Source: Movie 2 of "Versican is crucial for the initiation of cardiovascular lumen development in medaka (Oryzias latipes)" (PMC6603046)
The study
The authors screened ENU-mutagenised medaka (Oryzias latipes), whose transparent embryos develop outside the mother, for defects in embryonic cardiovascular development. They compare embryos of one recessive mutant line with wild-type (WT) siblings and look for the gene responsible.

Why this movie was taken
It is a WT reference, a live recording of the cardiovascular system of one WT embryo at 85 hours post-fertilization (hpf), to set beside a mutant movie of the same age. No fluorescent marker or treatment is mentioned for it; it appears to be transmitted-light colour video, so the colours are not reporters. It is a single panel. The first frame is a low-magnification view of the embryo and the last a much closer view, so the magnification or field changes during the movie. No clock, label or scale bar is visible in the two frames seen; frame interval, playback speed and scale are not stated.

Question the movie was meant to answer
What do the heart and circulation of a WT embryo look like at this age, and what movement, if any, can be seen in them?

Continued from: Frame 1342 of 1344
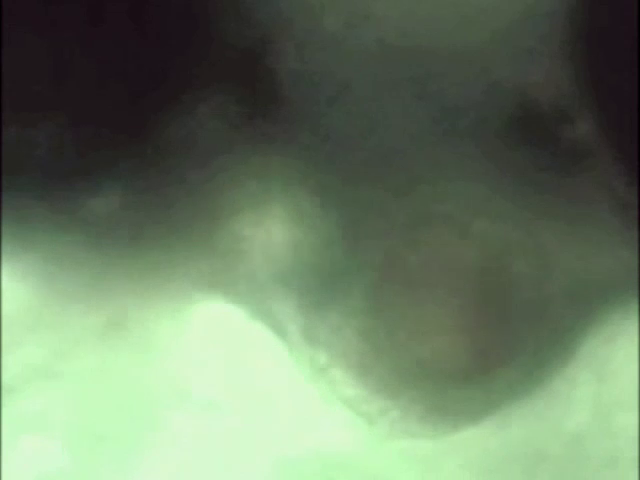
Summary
The 85 hpf medaka heart works as a two-stage pump at the junction of head and yolk, fed by blood that is visibly circulating. Frames 1-307 show the whole embryo in its chorion, where a projection between the still eyes changes shape rhythmically. Blood cells stream toward its flank through three channels on the yolk, probably the median yolk vein and the paired ducts of Cuvier. The closer views (frames 310-613, then 616 onward) resolve two reciprocating regions. The presumed atrium fills gradually, gaining a blood-like tint, then pales within a few frames as the presumed ventricle swells and its tinted core broadens (frames 343-364, 649-661). The ventricle then contracts over several frames: its core narrows and its wall gathers and seems to thicken, while the atrium refills (frames 661-670). Atrial contraction loading a relaxed ventricle explains this order. Outflow to the arch arteries is known from other work but not seen here. The cycle repeats about every 16 frames for some 80 beats, with no skipped beat and no decline in ventricular excursion across the closest view. Playback speed is unknown, so no heart rate follows. The jumps at frames 310 and 616 are magnification changes.

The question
The movie largely answers it. It shows a wild-type heart beating regularly, with two regions filling and emptying in alternation (frames 343-364 and 649-670, repeated to frame 1342). It also shows circulation on the venous side: cells move along the yolk veins to the heart (frames 1-307, again 313-613), about half an eye's width per beat. The veins reach the flank side, which supports calling that chamber atrium; the exchange of tint supports blood passing on to the ventricle. Flow inside the heart cannot be followed cell by cell, and valves, outflow and arteries are unresolved. The embryo looks well formed, without gross swelling around the heart (frames 1-307). It is a useful standard for rhythm, chamber filling and yolk circulation, but one embryo cannot define normal variation, and the recording includes no mutant.

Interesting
First, venous return pulses near the heart but is nearly steady far out on the yolk. Cells move about twice as fast just after the atrium has emptied as when it is full, and no reversal is detected (frames 34-307, 364-613). Tint also returns to the atrium first on the side away from the ventricle (frames 670, 1168). A relaxing atrium drawing blood in, with little backflow into the veins, would explain both. In medaka of this stage, other work reports a contraction wave that moves blood without significant backflow before valves form (PMC11346936). Confidence is high for one-way pulsed inflow at this sampling and low for how backflow is prevented. High-speed tracking of labelled red blood cells at both ends of the atrium would test it.

Second, the ventricle's granular wall stretches into a thin band at filling and gathers into a rounded mass during emptying (frames 649-670). This could reflect myocardial shortening and thickening, with cardiac jelly adding bulk. I am fairly confident it is wall, less so of the layer. High-speed imaging of a myocardial reporter with a cardiac jelly stain would separate them.

Third, the notch beside the atrium opens after the atrium pales and closes late (frames 937, 1342), about a quarter of a cycle behind. A pericardial or epithelial covering following chamber volume through fluid could cause this lag, but so could blood pooling where the yolk veins enter. Confidence in the lag is good, in its cause low. Light-sheet imaging with labelled pericardium and red blood cells would decide.

